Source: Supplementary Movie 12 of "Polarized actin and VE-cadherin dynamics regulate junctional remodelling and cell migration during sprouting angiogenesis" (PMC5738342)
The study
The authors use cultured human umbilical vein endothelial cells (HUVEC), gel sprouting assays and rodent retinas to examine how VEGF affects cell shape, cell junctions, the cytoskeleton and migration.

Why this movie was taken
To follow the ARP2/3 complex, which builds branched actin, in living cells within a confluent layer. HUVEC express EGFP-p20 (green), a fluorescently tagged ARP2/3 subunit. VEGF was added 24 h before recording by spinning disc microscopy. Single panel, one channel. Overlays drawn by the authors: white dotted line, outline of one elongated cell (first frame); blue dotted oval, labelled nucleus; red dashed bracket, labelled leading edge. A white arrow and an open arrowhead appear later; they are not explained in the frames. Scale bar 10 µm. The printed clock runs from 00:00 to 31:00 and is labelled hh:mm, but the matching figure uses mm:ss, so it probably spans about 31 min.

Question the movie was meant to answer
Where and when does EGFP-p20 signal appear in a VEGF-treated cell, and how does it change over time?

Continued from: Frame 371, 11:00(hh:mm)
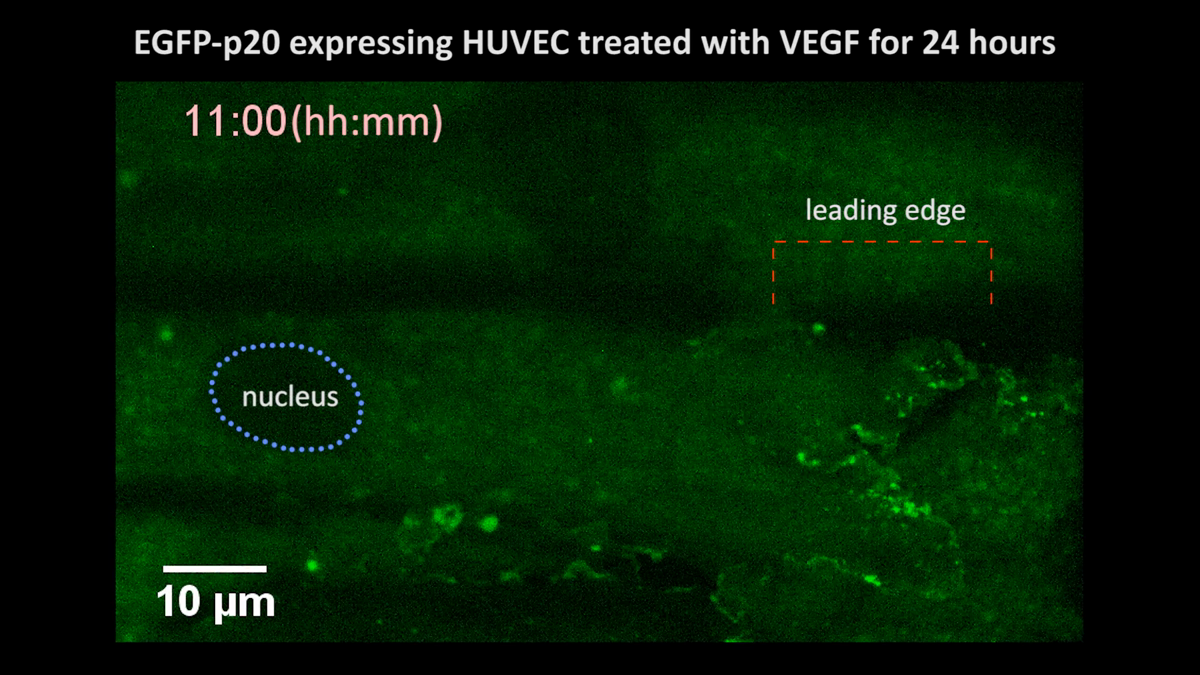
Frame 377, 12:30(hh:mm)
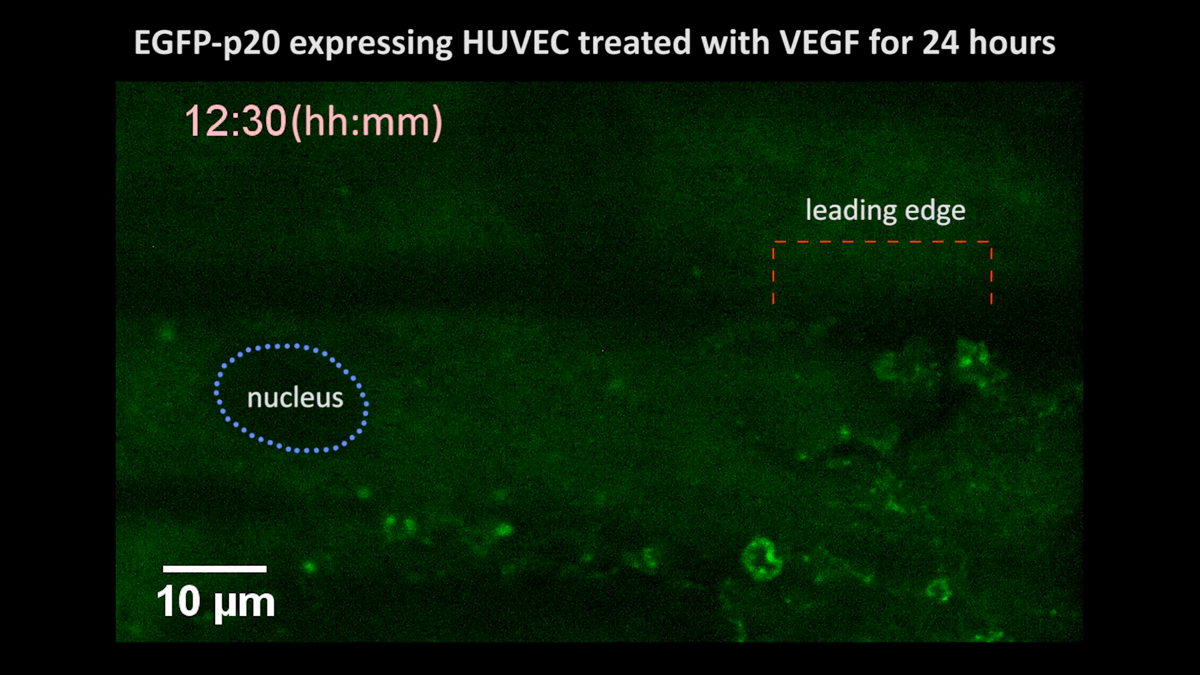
The border is back to separate branched-actin bursts, so the joined-up band at 11:00 was brief coordination or chance overlap. It had thinned to a few clusters by 12:00 and was weaker by 12:30, though diffuse signal also dimmed then.

The flank near the active corner gives the clearest burst. ARP2/3 formed a small arch there at 11:30, condensed into a bright patch about 2.5-3 µm wide by 12:00, and opened into a closed ring over 4 µm wide by 12:30. It strengthened despite the general dimming, so local recruitment is real. Outward expansion fits the moving-rim idea, but a round, closed rim suits a circular ruffle or macropinocytic cup as well as a lamellipodium.

Branching also fired beside the nucleus, where small p20 spots at 11:30 spread into a double arch almost 8 µm long at 12:00 and were gone by 12:30. The lateral border can therefore burst far from the leading end.

Ahead of the cell, p20 re-formed a ring of about 4 µm that widened and faded, while a patch beside it grew. On the opposite side, a spot near the leading end swelled into a disc and vanished within a minute. The marked nucleus advanced about 0.5 µm, without clear advance of the leading corner.

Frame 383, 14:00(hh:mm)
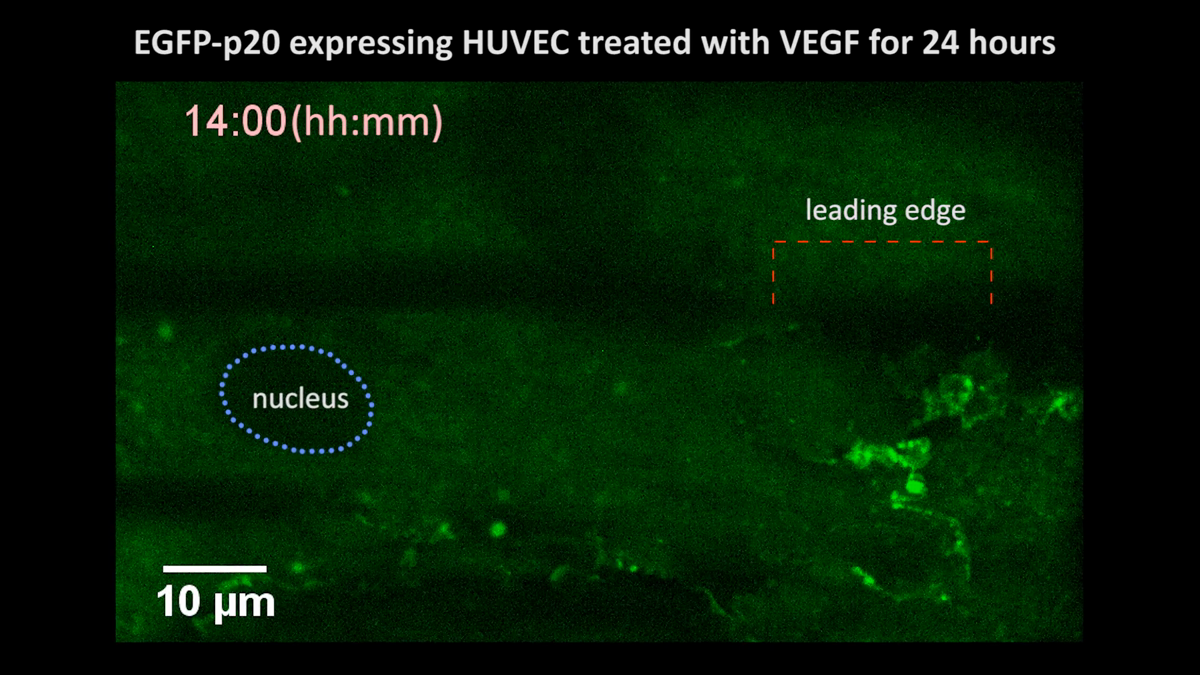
The leading end has switched on branched-actin assembly along much of its width. Halfway along it, ARP2/3 gathered into a ragged cluster by 13:00 and kept strengthening, reaching about 8 µm long by 14:00 as its front opened into a small loop roughly 2 µm farther forward. A dense spot formed beside it, and a thin beaded p20 line appeared by 13:30 and sharpened around the active corner. Together they trace most of this end. Such joined activity has now recurred, so chance overlap, which I offered at 12:30, looks less likely; shared Rac-WAVE activation is probable. The corner line itself has not clearly advanced.

The flank ring widened to nearly 5 µm, lost most of its rim, shrank to clumps on the side facing the leading corner by 13:30, then vanished, so that burst lasted about two minutes. Uneven collapse suits a ruffle or a failed lamellipodium.

Ahead, a p20 ring dispersed and a smaller one re-formed within a wider lacy patch. The opposite side fired only briefly.

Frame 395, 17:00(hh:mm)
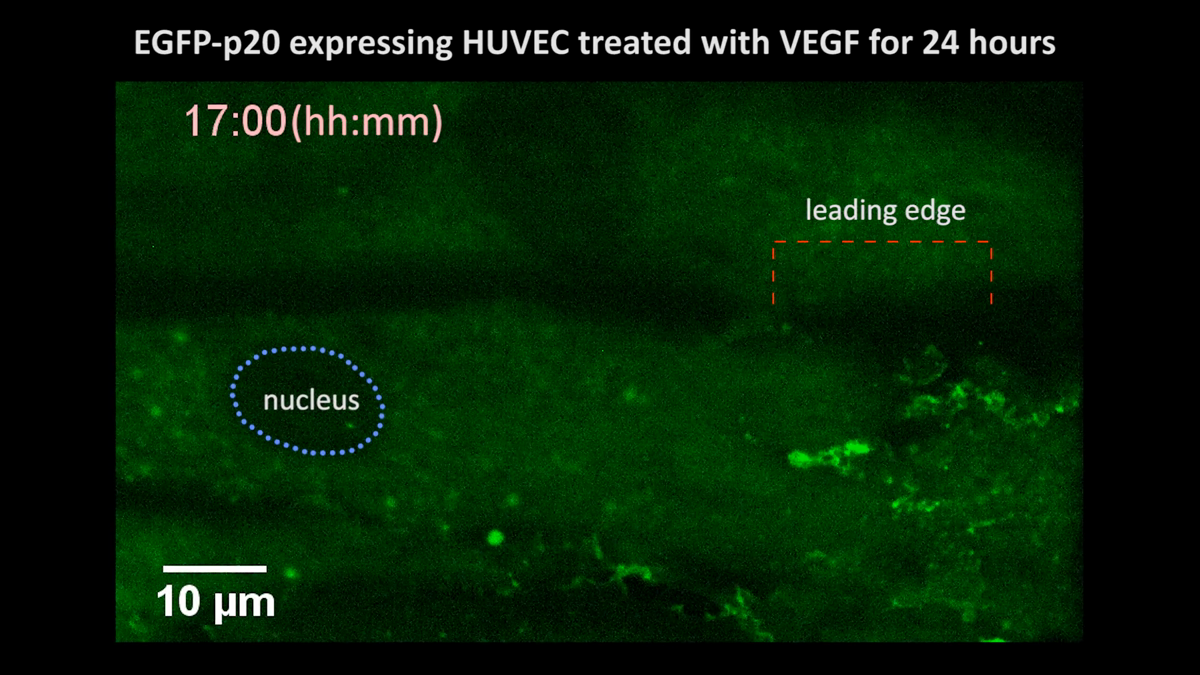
The leading junction has stayed active without a complete break, but its p20 has been rearranged and extended toward the nucleus. The front loop and dense spot split into two bright foci at 14:30 and into specks by 15:00, while the rear part of the 14:00 cluster remained as a small patch, weak at 16:00. At 16:30 a second knob appeared behind it, and by 17:00 the two formed a bright cluster about 8 µm long, centred some 5 µm nearer the nucleus. Fresh recruitment beside a surviving patch suggests activation spreading along one junction, although a neighbour could be pushing over this end.

The active corner's p20 outline was most complete at 14:30, remained as an arc through 16:00, then fragmented. It held nearly the same position from about 11:30 to 16:00, so the corner has paused while its network is renewed along a persistent edge. Ahead, the ring dispersed and was replaced by a beaded chain about 17 µm long.

The flank fired a patch that lasted over a minute, then new branching lines. One round flank spot stayed compact throughout, more like a vesicle or aggregate than a lamellipodium. The marked nucleus advanced about 1 µm. Dimming around 15:30-16:00 makes the losses then less certain.

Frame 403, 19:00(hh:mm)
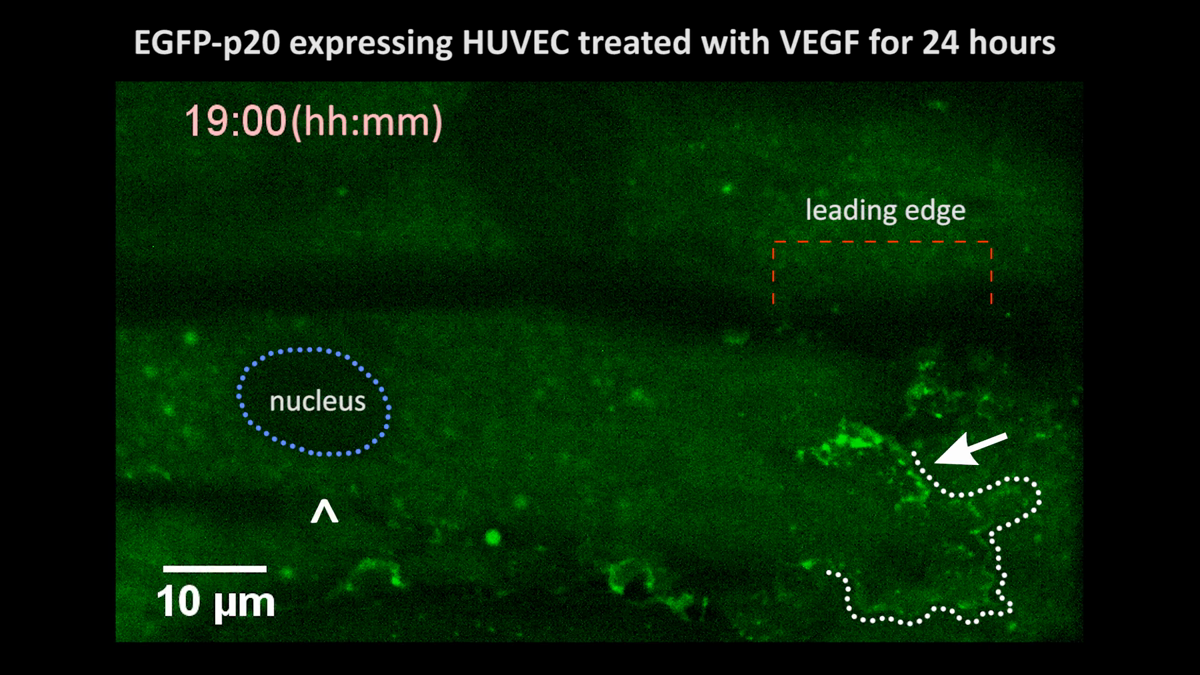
ARP2/3 recruitment now links separate sites along a leading junction that has moved forward. The front the authors draw at 19:00 lies about 8 µm beyond their first outline at the active corner, so the corner's small steps have added up to real displacement of the border.

The 17:00 cluster lost its rear knob, which became a ring about 2.5 µm wide at 18:00 and vanished by 18:30. Its front part persisted and spread into a lacy patch about 8 µm wide by 19:00. A beaded p20 line, now under the authors' arrow, joined it to the active corner at 18:00, favouring one shared junction, although a neighbour could contribute. Ahead, a p20 ring opened at 17:30, filled into a faint sheet with a rim about 1 µm farther out by 18:00, then collapsed into clumps, as a lamellipodium or ruffle might.

The drawn line hides much of the new front, so how much p20 it carries is hard to judge. Branching also fired beside the nucleus, near the 12:00 burst: an arch appeared at 17:30, spread to about 8 µm by 18:00 and cleared by 18:30; the arrowhead sits near there. Bursts are therefore not confined to the front, though those at the leading end recur more. The marked nucleus advanced about 0.6 µm.

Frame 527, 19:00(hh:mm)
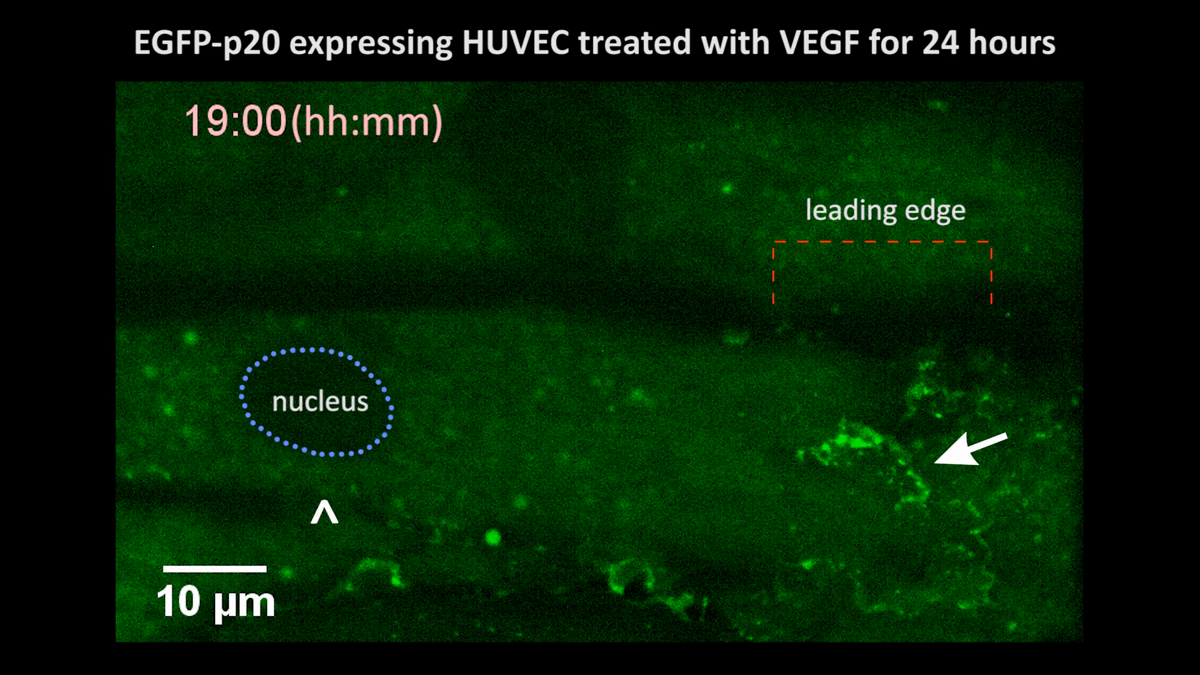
No biological time has passed: the clock still reads 19:00 and the p20 pattern is unchanged, with only the authors' drawn front removed, so the border it covered can be read. ARP2/3 is present there as a faint, beaded line about 1 µm inside the drawn contour, following its far side and around the active corner toward the flank. The forward lobe near the arrow holds only diffuse traces, with a thin p20 line several micrometres behind its tip.

So the front probably carries low-level branching along much of its border, while the strongest recruitment is in the lacy patch and the beaded line by the arrow. Whether that line marks the same junction or a neighbour's overlapping edge remains unclear.

The nucleus oval also moved about 0.3 µm without the clock advancing, so nuclear advances of that size partly reflect how the oval was drawn.

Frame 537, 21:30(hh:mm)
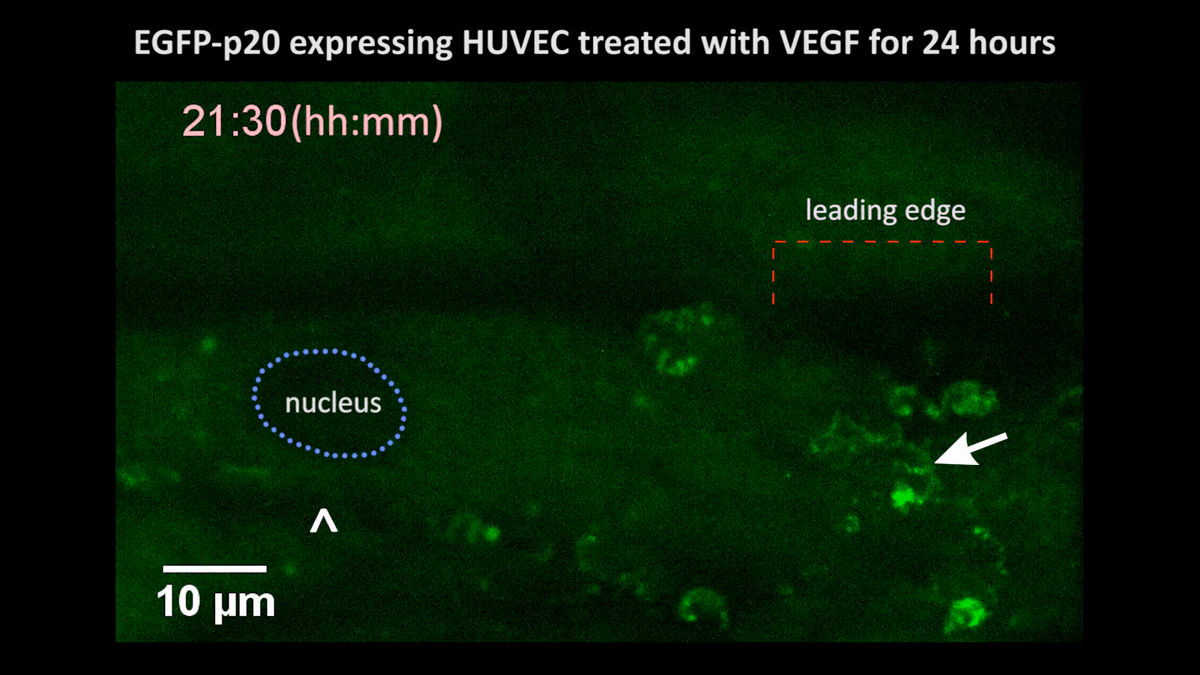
The long side opposite the flank now produces one of the largest branched-actin bursts so far. An ARP2/3 patch near the leading end, about 2-3 µm wide at 19:30, became a ring of about 6 µm by 20:30 and about 10 × 6 µm by 21:00, then broke into clumps by 21:30. This supports the moving-rim idea, though a circular ruffle or a neighbour's protrusion would look similar. Since it lasted at least two minutes, my one-to-two-minute limit on bursts was too short.

At the arrow, the linking line thinned as its lower end condensed into a p20 cluster that stayed bright from 20:30 to 21:30, suggesting sustained local recruitment. The lacy patch behind faded, re-formed by 21:00 and dimmed again. Ahead, an arc was replaced by a small ring and a filled disc, and further rings formed at the active corner and flank.

The nucleus oval moved forward about 1.3 µm, more than the earlier redrawing shift. Diffuse signal fell sharply at 21:30, so the late losses are uncertain.

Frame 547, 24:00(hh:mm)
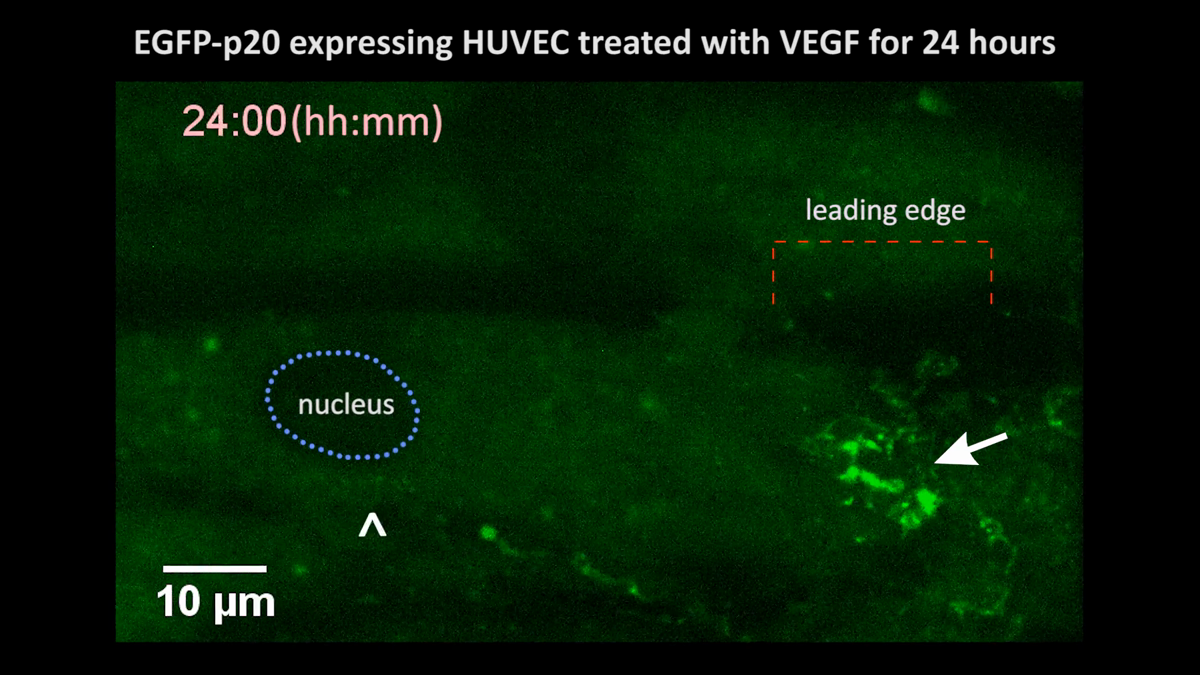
ARP2/3 recruitment is now strongest at the leading junction beside the arrow, where separate bursts merge into one sustained zone. The lacy patch opened by 22:00 into a ring about 7 µm wide, then joined the bright arrow cluster as a continuous p20 band at 22:30. By 23:30 a larger, broken ring, 8-9 µm wide, adjoined that cluster, and by 24:00 p20 had concentrated into a bar and clumps inside it. So branching can restart within old rims, probably through renewed local Rac-WAVE activation. The arrow cluster has stayed bright for over three minutes while shifting about 2 µm forward, suggesting continuous renewal.

The large opposite-side burst was gone by 22:00, but it left something behind. Diffuse cytoplasmic signal now bridges the dim strip between this cell and its lateral neighbour, over a stretch about 7-8 µm wide where the burst had been, and it is still there at 24:00. The burst probably drove a protrusion that persists as overlap after its ARP2/3 is lost, although the neighbour could own it.

Beside the nucleus, a faint arch recurred at 23:00-23:30 near the 17:30 site. The sites ahead weakened, and the active corner's disc broke up, leaving a beaded outline about 1 µm farther out than at 21:30. The nucleus oval advanced roughly 1.2 µm.

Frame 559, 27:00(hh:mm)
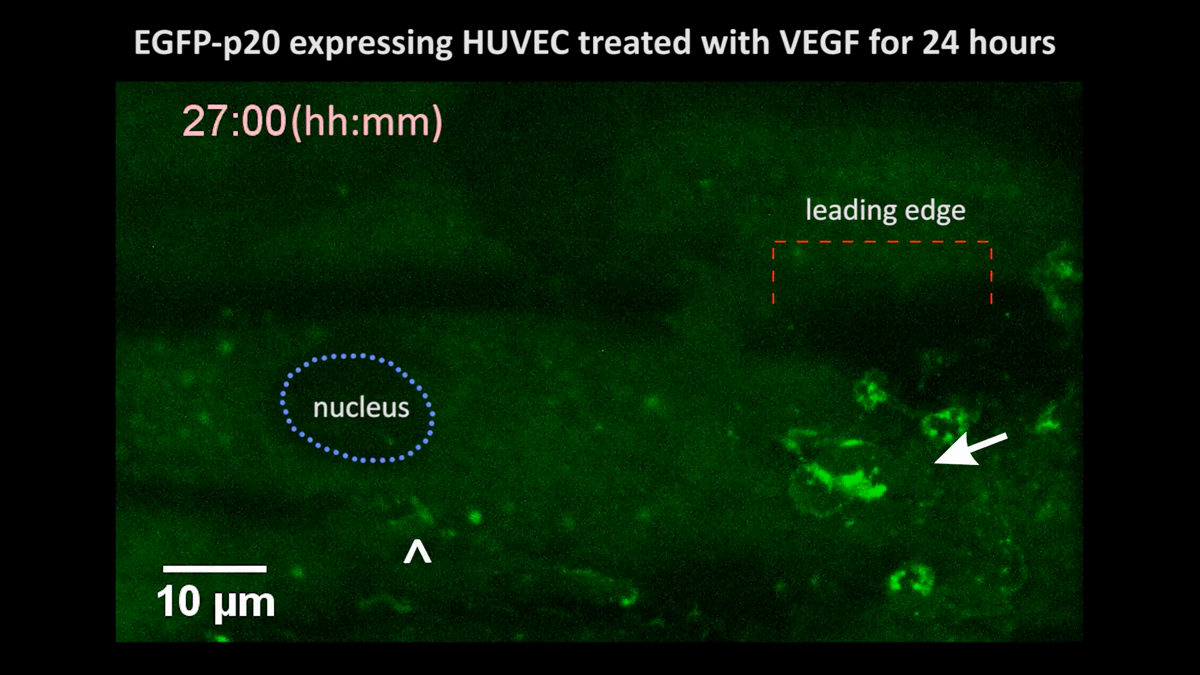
ARP2/3 recruitment at the leading junction is breaking up at one site while being sustained beside it. The arrow cluster dispersed by 24:30, leaving beads that trail toward the active corner. The neighbouring bar persisted, weakened by 25:00 during general dimming, then rebuilt to about 8 µm long by 26:00. By 27:00 a thin, curved p20 rim had opened on its rearward and flank-facing side. Such persistence suggests lasting local Rac-WAVE activation, with a small lamellipodium or ruffle spreading from it.

Between the bar and the opposite long side, a short, straight p20 line has condensed since 24:00-24:30. It stays in place within about 0.5 µm while the nucleus oval advances about 1.5 µm, so it seems anchored, perhaps at a stable junction or adhesion, rather than carried with the cytoplasm.

Farther ahead, an older ring dispersed, then scattered p20 joined into a string by 26:00 and formed two rings about 3-4.5 µm wide. The active corner thinned to a faint arc, about 1 µm farther out than at 24:00, so the border moved on although the arrow cluster did not last. A ring on the adjoining flank opened at 25:30, condensed and re-formed by 27:00. Activity beside the nucleus was weaker, and an opposite-side burst was brief, while the diffuse bridge to the lateral neighbour persisted.

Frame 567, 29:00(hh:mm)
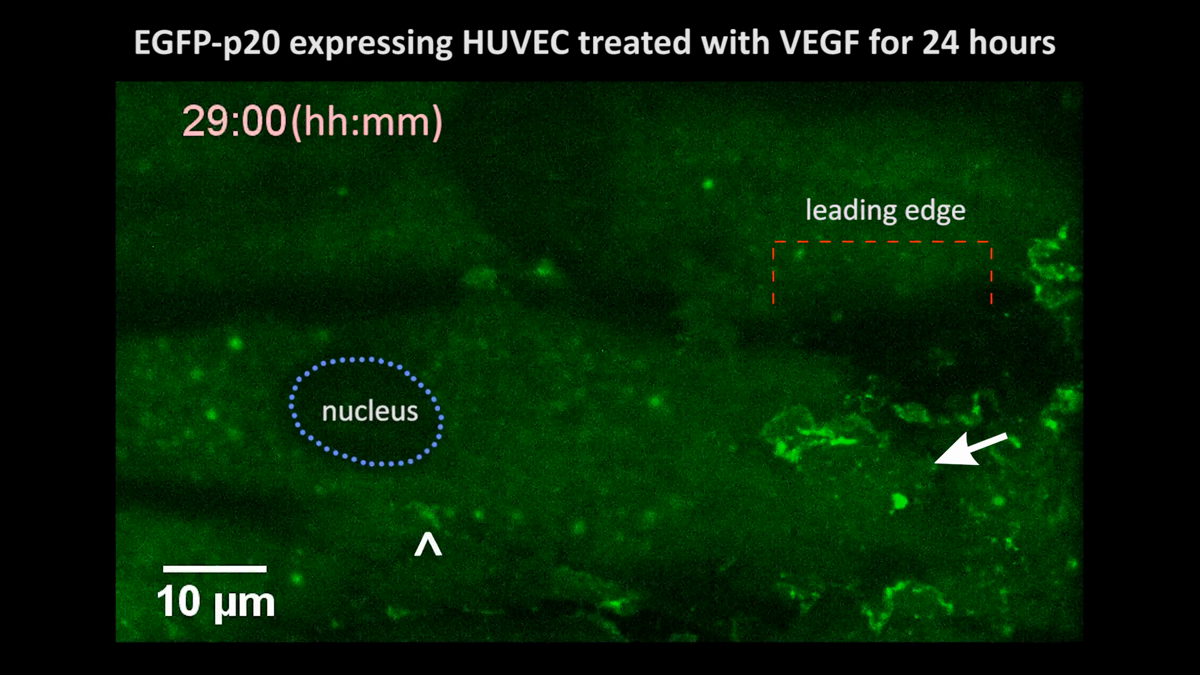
The leading junction hands branched-actin assembly from one site to its neighbour. The long-lived ARP2/3 bar lost its thin outer rim by 27:30, so the spreading I inferred at 27:00 was brief. By 28:00 the bar had shrunk to a compact spot, about 1.5-2 µm wide at 29:00, perhaps residual network or a vesicle. The short, straight p20 line survived this collapse, lengthened by 28:30 and became the core of a looped patch about 12 × 5 µm by 29:00. Diffuse signal also rose at 29:00, but would not create new loops.

Ahead, p20 opened from a clump into a U-shaped rim about 6 µm wide by 28:30, then fragmented, again fitting a moving lamellipodial rim or ruffle. The flank ring vanished within 30 s, and that region re-fired, building a broad arch by 29:00. The active corner's arc strengthened at 28:00, then broke up; it lay about 12 µm ahead of its 00:30 position.

Beside the nucleus, an arch with a curved edge peaked at 28:00 and was nearly gone 30 s later, the fourth such burst there at intervals of about five to six minutes. On the opposite long side, small p20 patches appeared near the lateral neighbour from 27:30 and had strengthened by 29:00. The nucleus oval advanced about 0.9 µm.

